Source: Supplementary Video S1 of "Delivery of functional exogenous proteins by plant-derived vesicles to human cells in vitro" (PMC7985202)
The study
The authors isolate extracellular vesicles from grapefruit juice, load them with a foreign protein (human HSP70 or bovine serum albumin, BSA) by passive incubation plus sonication, wash away free protein, and test them as protein carriers in cultured human cells and in mice.

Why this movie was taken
It is the live-imaging part of the cell culture tests. Living human colon cancer cells (DLD1, according to the matching figure panel) are filmed by confocal microscopy after loaded vesicles are added. Grey is the transmitted-light image of the cells. Red is presumably the Alexa Fluor 647 label on the cargo protein; the vesicles themselves are not said to be labelled. The paper does not say which protein is used here, nor what the sparse green signal is. Single panel, one plane (z = 0.0 µm), 105 frames, about 2 min apart judging by the printed clock, for about 3 h 28 min. Scale bar 25 µm.

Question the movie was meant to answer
Does the labelled protein signal associated with the cells change over time after loaded vesicles are added, and if so, where and when?

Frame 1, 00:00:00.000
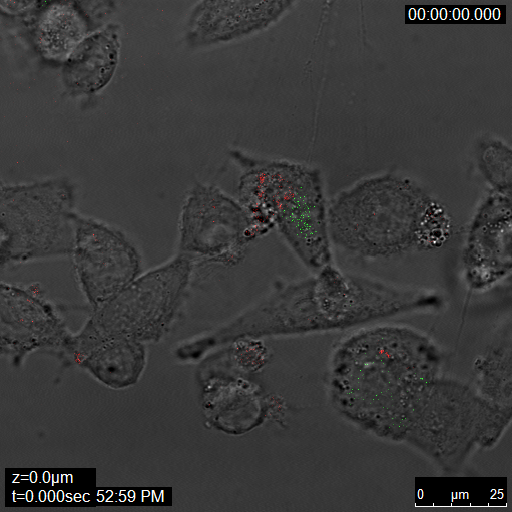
These are living, adherent colon cancer cells, probably DLD1: some are flat and spread, some stretched between thin tails, some rounded, and several touch their neighbours. Such epithelial cells constantly sample the medium. In other work, extracellular vesicles bind the surface, enter mainly by endocytosis or macropinocytosis, and travel through endosomes toward lysosomes; some may fuse with membranes and release cargo into the cytosol. The experiment asks whether protein carried by grapefruit vesicles accumulates in these cells. The presumed Alexa 647 label reports the dye on the cargo, not the vesicle membrane or whether the protein is still intact.

Cargo is already with the cells as the clock starts, so this is not a zero-uptake baseline, and the delay since vesicle addition is unknown. Its distribution is very uneven. One granular, spread cell holds many puncta, as expected for endosomes, and more label lies among refractile vacuoles or fragments where it meets its neighbour. Most other cells carry only a few specks, while some label sits at cell margins and on small granular bodies, possibly blebs or debris. A single optical plane cannot firmly separate internal from surface-bound cargo. The second, unidentified signal is scattered mainly over two cells and largely apart from the cargo puncta.

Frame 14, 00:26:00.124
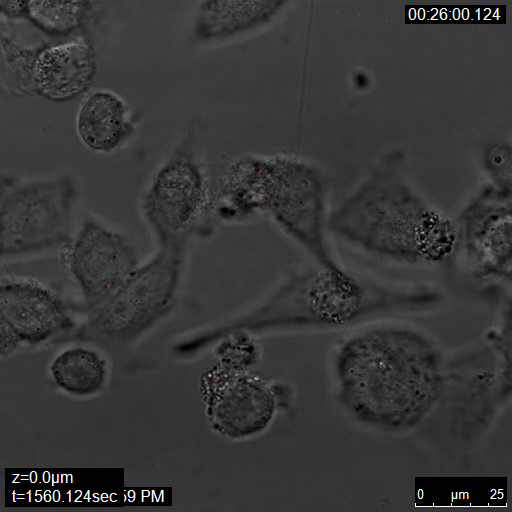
The cells do not show steady cargo build-up here; the area of detectable label falls by about 80%, with losses in most of them. The granular cell loses most of its puncta within about 12 minutes. Spread cells blur while round bodies sharpen, so the focal plane has probably risen away from labelled compartments. A shared cause like this fits a loss in several cells at once better than exocytosis, though bleaching could contribute. Acid quenching is less likely, since Alexa 647 is largely pH-insensitive.

The large round cell behaves differently: its initial cluster disappears, then one compact spot appears by 8 minutes, is bright from 10 to 24 minutes, stays nearly in place and is faint by 26. It could be a late endosome or lysosome collecting cargo, or a vesicle clump on the surface; no merging is resolved. The unidentified second signal falls by roughly half or more from one frame to the next and is nearly gone by 6 minutes, which fits bleached autofluorescence, although its source is unknown.

The cells remain motile. One small cell rounds up and separates from its neighbours at lower left, and another does so at upper left, through loosened adhesion, stress or mitotic entry; no division is visible.

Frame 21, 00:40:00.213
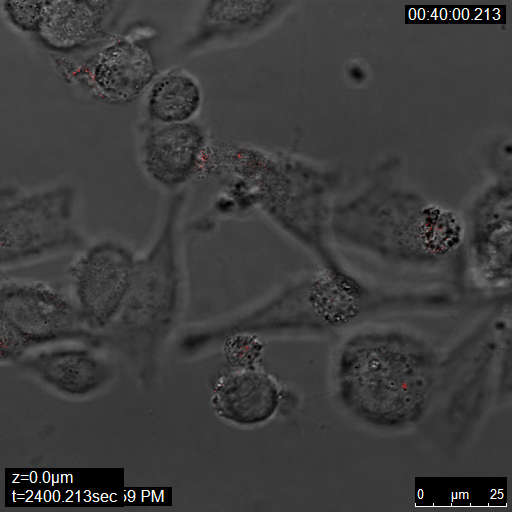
Cargo label becomes detectable again in most labelled cells, covering about four times the area seen at 26 minutes, so the earlier decline was not a lasting loss. Within each cell it returns at particular sites. Faint label already lies in the thin region behind the vacuolated cell at upper left at 26–28 minutes and forms denser, irregular strands from 36. From about 30 minutes label also strengthens where the granular cell meets its neighbour, and then in two compact granular bodies. The strands could be surface-bound vesicles swept rearward on a trailing membrane, or endosomes there. The granular bodies may be dying cells or fragments that bind cargo passively. The right-hand body was already sharp at 26 minutes with little label, so focus alone explains its gain poorly. The large cell's spot comes and goes, consistent with a compartment crossing the focal plane.

The small upper-left cell extends and withdraws a thin process, then travels about 20 µm to meet the neighbouring cell, whose body advances while its tail thins. The rounded lower-left cell re-spreads by 36 minutes, which argues against my earlier suggestion of mitotic entry and fits reversible adhesion.

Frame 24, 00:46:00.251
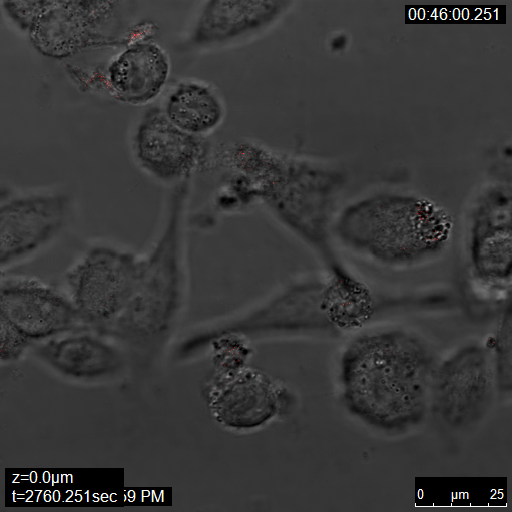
Several cells are shortening and moving, and much of the cargo redistributes with them; the field as a whole gains no label. At upper left, the vacuolated cell advances about 4 µm and its labelled strands follow, so that cargo is physically coupled to its rear, on the membrane or inside. The small round cell beside it slides along its lower neighbour, showing that its contacts are weak enough to remodel within minutes.

At right, a spread cell draws into an oval, and the labelled granular body shifts with its edge. That body may therefore be attached to this cell or be its vacuole-rich end, rather than a separate dying fragment. At lower right, a thin cell shortens abruptly after 44 minutes, probably by releasing adhesions under actomyosin tension.

Cargo fades at the granular cell's contact by 44 minutes, and the large cell's spot is gone by 42, so neither shows sustained accumulation. The refractile protrusion at upper left is labelled only at 46 minutes, too briefly to call uptake.

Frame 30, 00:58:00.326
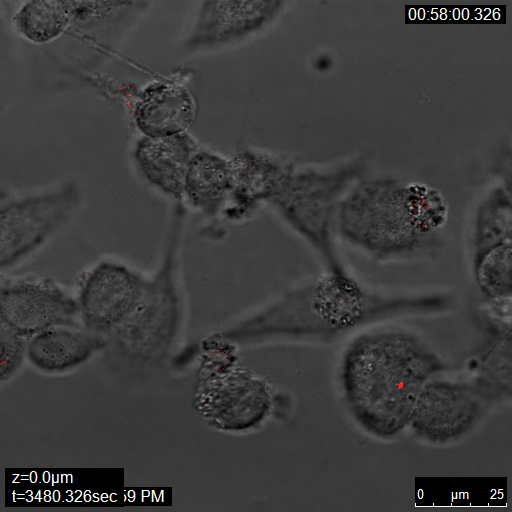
The cells at upper left are pulling together, and cargo travels with one of them. The vacuolated cell moves about 12 µm in 12 minutes to press against its lower neighbour. Its labelled strands trail behind it throughout, which supports firm attachment to, or enclosure in, its rear. A thin, straight tether joins it to the upper-left cell, which is itself rounding up; this is probably a retraction fibre left as adhesions release. The small round cell moves nearly 20 µm and wedges against the granular cell, yet stays almost unlabelled, so contact with labelled neighbours does not visibly transfer cargo.

The large cell regains a compact spot at 52 minutes that brightens through 58, almost stationary. Its return, revising the earlier loss, fits a late endosome or lysosome re-entering focus or gaining cargo, though a surface clump remains possible. The refractile protrusion kept its label until 50 minutes, longer than I implied, then lost it. The granular body at right gains modestly as it sharpens, so focus may contribute.

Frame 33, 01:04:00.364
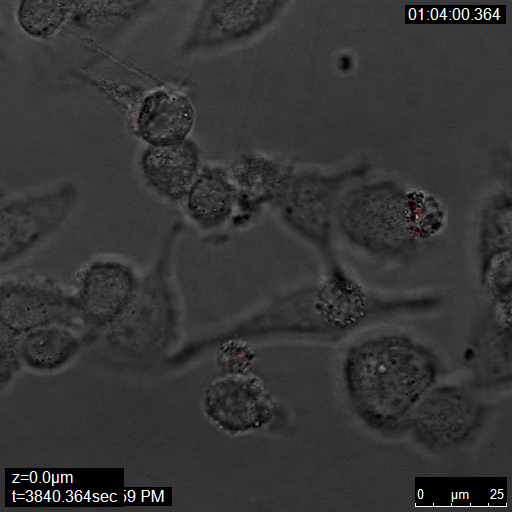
Several cells are rounding and loosening contacts, while cargo label persists mainly in the granular bodies. Below the long spindle-shaped cell, a round cell's labelled granular cap becomes a small sphere joined by a narrow neck, mostly by 62 minutes. The same sphere already stood apart at 0–12 and about 38–42 minutes and merged with the cell's granular flank in between, so this is a repeated change in shape or in the level being viewed rather than a first shedding event. Its label stays inside the sphere's outline; it could be a bleb or lobe of this cell, or an attached dying cell, and one plane cannot show whether the neck is open. The granular body at right also stays labelled.

The large cell's spot is bright to 60 minutes, weaker at 62 and almost gone at 64. Other granules in that cell sharpen meanwhile, so its compartment probably left the focal plane as the cell changed height, rather than being degraded or exported.

At upper left, the middle cell of the chain becomes rounder and a neighbour's thin process draws about 5 µm away from it, as expected if cortical tension now outweighs adhesion. The trailing strands dim by 64 minutes but remain at that rear.

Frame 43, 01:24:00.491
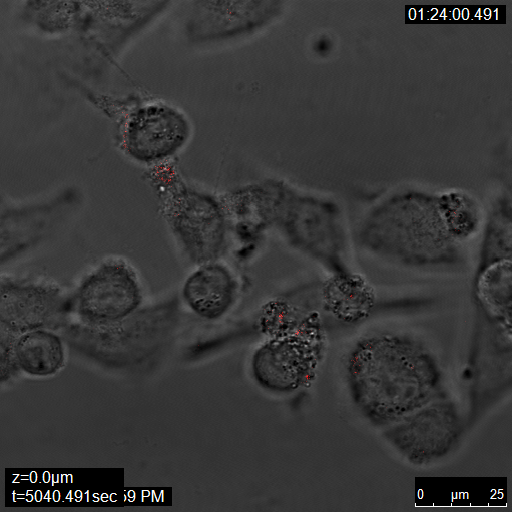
The middle cell of the upper-left chain gains detectable cargo and then holds most of it at its rear, while label in the field as a whole changes little. The cell is essentially unlabelled at 64 minutes and becomes speckled by about 68. It then elongates as its body advances roughly 18 µm away from the vacuolated cell, and by 78 minutes most of its label is a tight cluster in the narrow tail left behind, as in its neighbour's trailing strands. New binding or label entering focus could explain the gain; rearward flow of surface-bound vesicles or endosomes held in the tail would both fit its position. The small round cell ahead travels about 25 µm and still stays almost unlabelled.

The granular sphere below the spindle cell is not shed: its neck broadens into a vacuole-rich flank carrying scattered cargo. The granular body at right moves about 10 µm with its oval cell, strengthening attachment, while losing most of its label.

The large cell's new puncta lie mainly near one edge, with focus still a possible cause. A labelled fragment appears briefly between cells at 74–78 minutes, so some cargo is probably extracellular.

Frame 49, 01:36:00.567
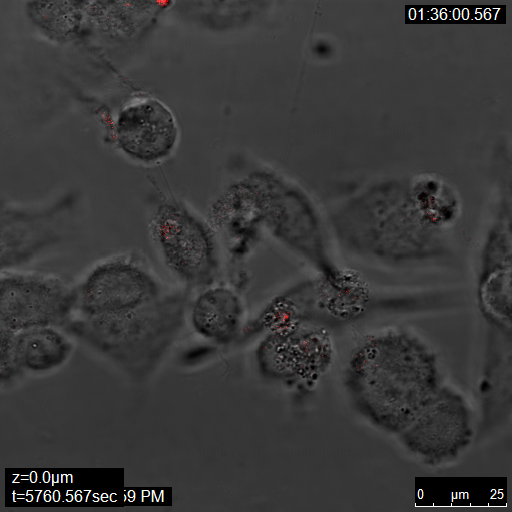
The middle cell of the upper-left chain is recovering its tail, and its cargo comes with it. The tail lets go of the vacuolated cell by 86 minutes, leaving fine fibres between them, and shortens until the labelled cluster overlies the cell body by 96, about 15 µm from its start. The cargo is therefore firmly bound to or inside this cell, probably carried by actomyosin contraction; one plane cannot separate endosomes from surface vesicles. The vacuolated cell stays rounded, with its labelled strands on thin trailing material outside the body. Its refractile cap carries a bright patch at 86 minutes that is nearly gone by 88.

Between 90 and 92 minutes label increases in every labelled group of cells at once, by roughly 1.4 to 4 times. Separate cells are unlikely to take up cargo in the same two minutes, so a shared change in focus or detection probably contributes.

The granular sphere is compact again. In the right-hand granular body, dark contents clump inside a clear, bleb-like outline as its label returns at 92 minutes, suggesting local degeneration.

A lower-left round cell shows a compact spot only at 88–92 minutes. Intense label enters at the top edge from about 92–96, possibly a vesicle clump, so not yet evidence of uptake.

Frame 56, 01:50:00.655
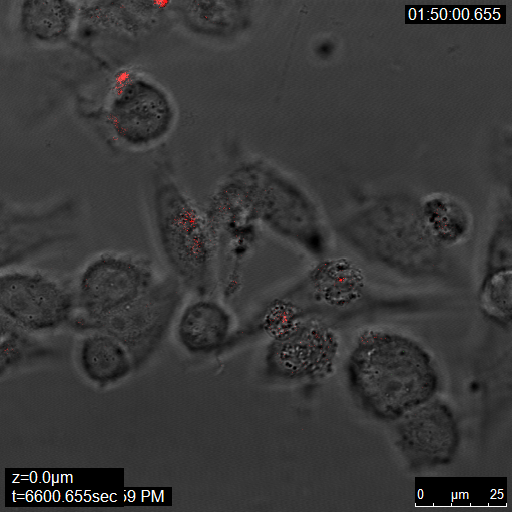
The rounded vacuolated cell gathers more detectable label at its margin, roughly five times the area it had at 96 minutes. Specks appear at its refractile cap, where label had flashed at 86 minutes, by about 100 and become a dense patch from 104. Most granular bodies do not gain label meanwhile, so this is a local change rather than a field-wide one. Its older trailing strands now meet or overlie the cell edge as it shifts about 5 µm back toward its retraction fibres. The patch could be surface cargo drawn together as membrane is retrieved, newly bound vesicles, or label entering focus; its edge position does not show uptake.

The middle cell re-spreads and its cargo, also increasing, resolves into two groups about 8 µm apart, well inside its outline. Endosomes redistributing along the cytoskeleton would fit, though cargo on its upper surface would look similar.

Motility and label remain uncoupled: the lower-left round cell migrates about 17 µm, fastest between 100 and 104 minutes, almost unlabelled. The granular cell's tail also pulls free of the granular body beside it, probably by contraction.

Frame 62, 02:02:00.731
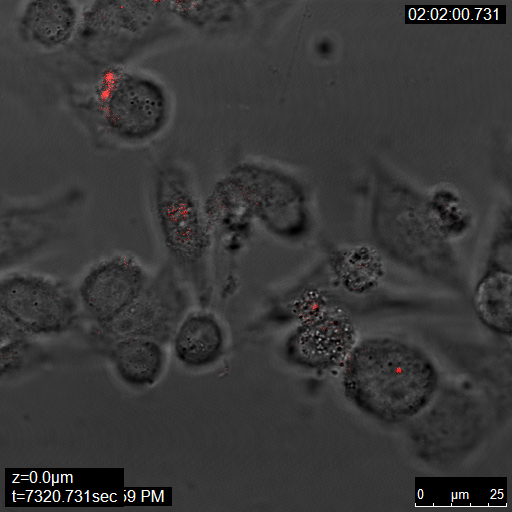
A mechanical release drives the biggest movement, and cargo moves with the cells rather than spreading. The spindle cell's process lets go of the small round cell at about 114 minutes and withdraws, leaving a fine fibre. Between 114 and 116 minutes the labelled granular sphere jumps about 6 µm the same way with its cargo cluster intact, so elastic recoil or contraction of the spindle probably tows it. Its granular partner is carried against the large cell.

The vacuolated cell's marginal patch strengthens and shifts about 4 µm to join its older strands as one band, while the label on this cell grows by about two thirds. Membrane retrieval could gather surface-bound cargo into the band, but gathering alone may not account for the increase; more binding from the medium or label entering focus may contribute.

The large cell's compact spot reappears at 114 minutes, fades, and is bright again at 120–122, well inside the outline. This fits a lasting endosome or lysosome crossing focus better than repeated fresh uptake.

The lower-left cell moves 9 µm, mostly after 118 minutes, almost unlabelled. The right-hand granular body loses its clear bleb and nearly all its label.

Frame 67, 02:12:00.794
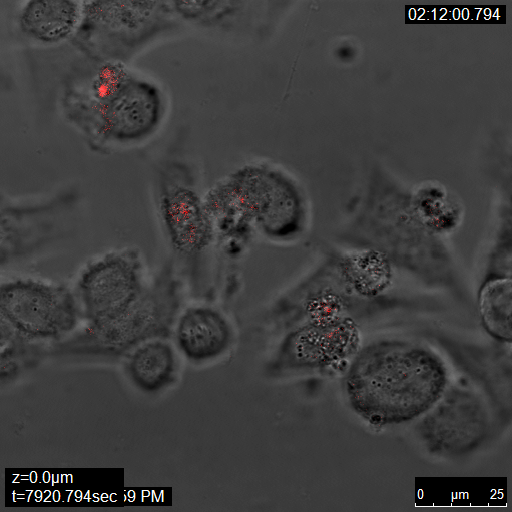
The middle cell contracts around cargo it already holds. Between about 126 and 130 minutes it withdraws its upper end and becomes a compact oval, while its two labelled groups stay roughly 6 µm apart. This fits cargo held in endosomes or firmly bound to the cell body. The curved granular cell beside it shows more puncta from 126 minutes, well inside its outline near the dark vacuoles. They could be late endosomes gathering or coming into focus, so this is not yet evidence of new uptake.

The vacuolated cell's cargo stays between its rounded body and a granular membrane skirt, with no visible entry into the body.

The granular sphere and its partner gain label modestly. The right-hand body regains its clear rim and label by 132 minutes, so the loss I reported was temporary. The large cell's spot flickers and is nearly gone at 132, as other granules sharpen, again favouring focus. The lower-left cell moves about 3.5 µm, still almost unlabelled.

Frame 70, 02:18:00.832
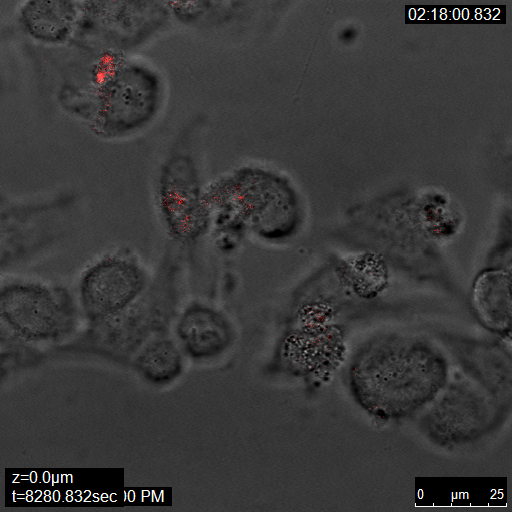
The middle cell re-extends while its cargo stays in the granular half of the cell. Its upper end becomes a clear, smooth-edged lobe by about 136 minutes and has a faint process by 138, yet both labelled groups remain lower down, about 7 µm apart. The lobe could be renewed protrusion or the nuclear region returning to focus; endosomes are often clustered to one side of the nucleus, but surface cargo is not excluded. The curved cell keeps a similar row of puncta near its vacuoles throughout, so this is a lasting store rather than a momentary signal.

The vacuolated cell shifts roughly 4 µm with its cargo band, which still does not visibly enter the rounded body.

The granular sphere and its partner move about 4 µm away from the large cell, opening a gap; that contact was therefore weak. Their label fades as their vacuoles change appearance, so focus may explain the loss. A lower-left spread cell rounds into a smooth oval, almost unlabelled, so shape change again occurs without visible cargo gain.

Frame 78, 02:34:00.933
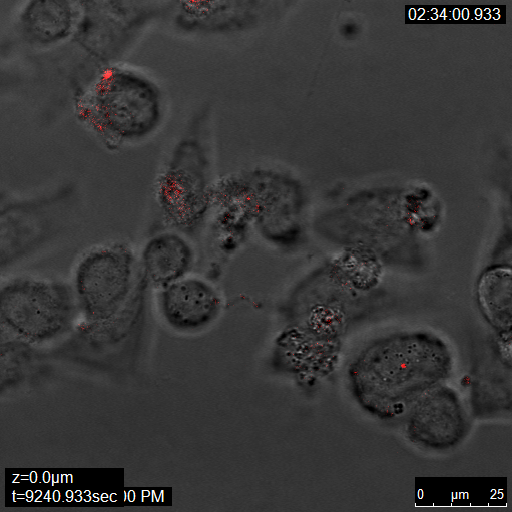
One small round cell at lower centre now carries cargo on a thin, beaded process. The cell moves about 8 µm up toward the curved cell between 140 and 144 minutes, as the process appears toward the granular sphere. It is probably a retraction fibre or filopodium with trapped vesicles. In other work filopodia can carry vesicles inward, but these outer spots mainly shift with the cell, so transport toward its body is not shown.

Its almost unlabelled neighbour flattens from about 142 minutes, then apparently slides past and rounds up above it by 154, nearly 30 µm away; more than half of that shift is over by 148, while it is still flat.

The middle cell's two cargo groups become nearly continuous within its granular half, suggesting endosome clustering, though focus or surface label could contribute. The vacuolated cell draws in its skirt; cargo spreads through it, with one bright clump near the tether, still at the margin.

The large cell's compact spot reappears by 150–152 minutes as its lower neighbour rounds against it. A labelled fragment beside that neighbour may be extracellular.

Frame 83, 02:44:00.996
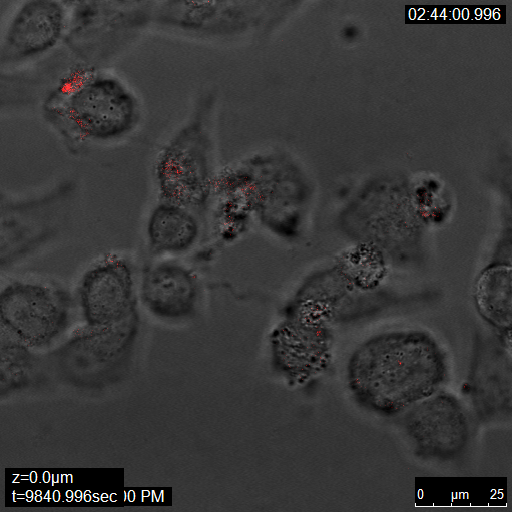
The vacuolated cell moves in one mechanical jump and takes its cargo along. It stays nearly still until 160 minutes, then moves about 7 µm sideways within the next two minutes, probably as an adhesion gives way under tension. The dense clump turns with it, from the top of the cell to one side. The cargo stays in the granular cap and a thin strand at the margin, while sharply focused granules inside the body carry no visible label. That favours surface or peripheral cargo over deep uptake here.

The curved granular cell meanwhile gains label, by about half, along its granular side and among its dark vacuoles. This fits continued binding or uptake, although label entering the plane would look similar; the middle cell's label becomes sparser at the same time.

The small round neighbour moves about 8 µm, mostly by 158 minutes, and presses against the middle cell's labelled half, yet stays unlabelled. This again argues against transfer by contact.

The beaded process loses its label while remaining visible as its cell flattens away from it. Its vesicles may have detached or left focus; delivery to the body is not seen. The large cell's spot persists to 162, then fades.

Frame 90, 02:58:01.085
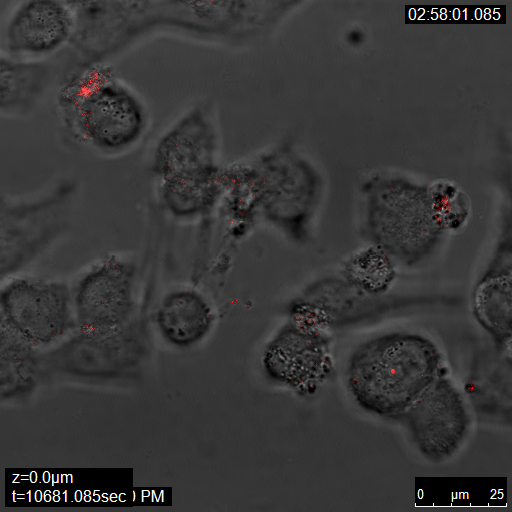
The middle cell's cargo becomes hard to detect as its almost unlabelled round neighbour pushes roughly 10 µm against it and partly overlaps it. Label is strong at 166 minutes, weaker at 168 and sparse from 172, while the overlapping outlines blur. Displacement of its endosomes or surface cargo out of the optical plane seems likelier than sudden degradation or export. The neighbour shows no matching gain.

The right-hand granular body shows the largest gain: its label rises about sixfold between 174 and 176 minutes and increases further by 178, inside its clear bleb. So fast a rise suggests that stored cargo rotated or moved into the plane, rather than uptake within two minutes.

The lower-centre cell moves away from the middle group and rounds up, mostly after 176 minutes. Straight strands left above it are probably retraction fibres from lost adhesions. Spots on its beaded process return from about 170 minutes, so focus explains their earlier loss better than detachment; they stay outside the body.

At lower left, a compact cargo cluster persists from about 170 minutes where two cells meet, perhaps vesicles trapped at the contact or held in endosomes. The large cell's spot brightens again nearly in place, as expected of a lasting compartment.

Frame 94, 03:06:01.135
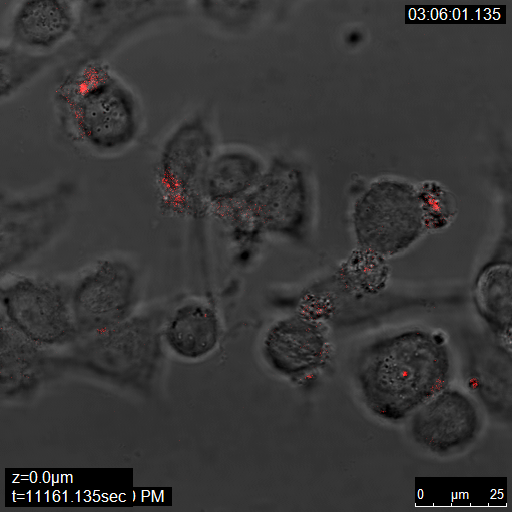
The middle cell still has its cargo, so the earlier loss was displacement from the focal plane rather than degradation or export. Its label returns from about 182 minutes and is strong along its lower-left side by 186, as the round neighbour slides off it, covering more area than before the overlap at 166. More cargo has therefore bound or entered, or more of it now lies in the plane. That neighbour travels roughly 15 µm, mostly after 182 minutes, and wedges against the curved cell, still almost unlabelled despite long contact with two labelled cells. The curved cell's puncta peak at 184 minutes and fade at 186 as its vacuoles blur, so focus is the likely cause of that fading.

The right-hand cell rounds up by 182 minutes, probably through cortical contraction, and its labelled granular body stays attached and keeps its recent gain. The granular sphere's partner also becomes smoother, with some label left at its lower edge.

The large cell shifts about 3 µm and its compact spot moves with it, supporting a lasting endosome or lysosome. Cargo also gathers where this cell meets its rounding lower neighbour, faintly from about 180 and clearly by 186. Vesicles trapped at the contact or peripheral endosomes would both fit.

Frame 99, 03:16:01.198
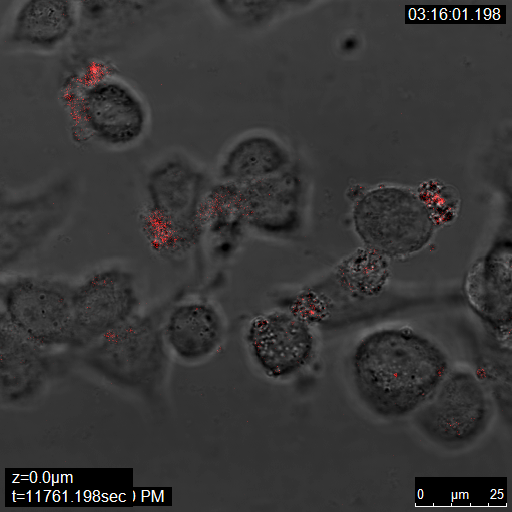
Cargo increases in several cells here, in the middle cell, the vacuolated cell's skirt, the right-hand granular body and a lower-left pair, and label in the field grows by over a third. The middle cell moves about 11 µm away from its round neighbour, and its cargo now travels at the front. Its pointed upper end shortens, mainly after 190 minutes, while the labelled granular half leads. So the rear position seen during earlier tail retraction is not a fixed polarity; the cargo seems bound to this granular region, on or inside it. The round neighbour slides about 7 µm along the curved cell, still almost unlabelled. The curved cell's puncta become clearer again as it is uncovered, confirming that their fading was not loss.

In the vacuolated cell, body and cargo part slightly: the dense clump shifts about 5 µm onto the granular skirt, outside the body, again favouring peripheral over deep cargo.

The granular sphere's partner shows many refractile vacuoles by 192 minutes, with label only in scattered rim spots. This suggests vacuolation or stress, though focus could reveal existing vacuoles. Small blebs or fragments sharpen around the rounded right-hand cell. The large cell's spot is bright until 194 minutes, then fades, as before.

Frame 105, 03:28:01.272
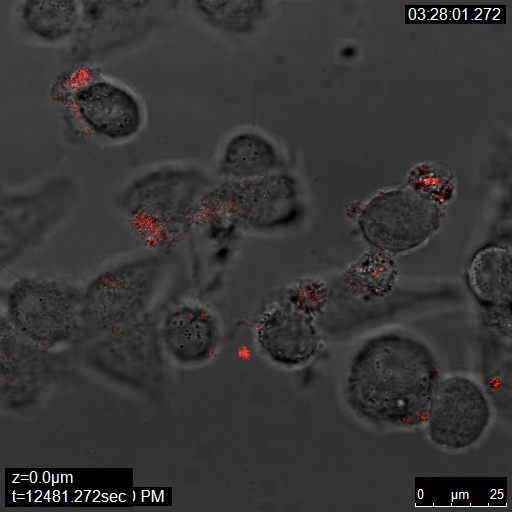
The movie ends with more cell-associated cargo than at any earlier time. Label now covers about twenty times the area seen at 26 minutes and nearly four times that of the first frame, and it is still rising slightly, so accumulation in the cells is clear although it is uneven. The middle cell re-spreads into a broad dome while its cargo increases in the same granular part at one edge. The vacuolated cell's clump shifts roughly 4 µm with its skirt and still does not visibly enter the body. Lower-left spread cells, almost unlabelled for much of the movie, now carry scattered puncta. The round neighbour stays almost unlabelled.

The granular sphere's partner loses its many refractile vacuoles within two minutes, so focus explains them better than the vacuolation or stress I suggested. The right-hand granular body keeps its label and moves about 5 µm as its cell becomes oval.

In the large cell, an unlabelled refractile granule crosses about 14 µm in ten minutes, either a vesicle transported inside or a particle on the surface. The compact cargo spot disappears by 204 minutes. Label near the cell contact already builds from 198 while the spot is still visible, so the two are separate cargo.

An intense clump appears in open medium only at 208 minutes, probably free vesicles or shed debris. Internalisation and cytosolic delivery are not shown.

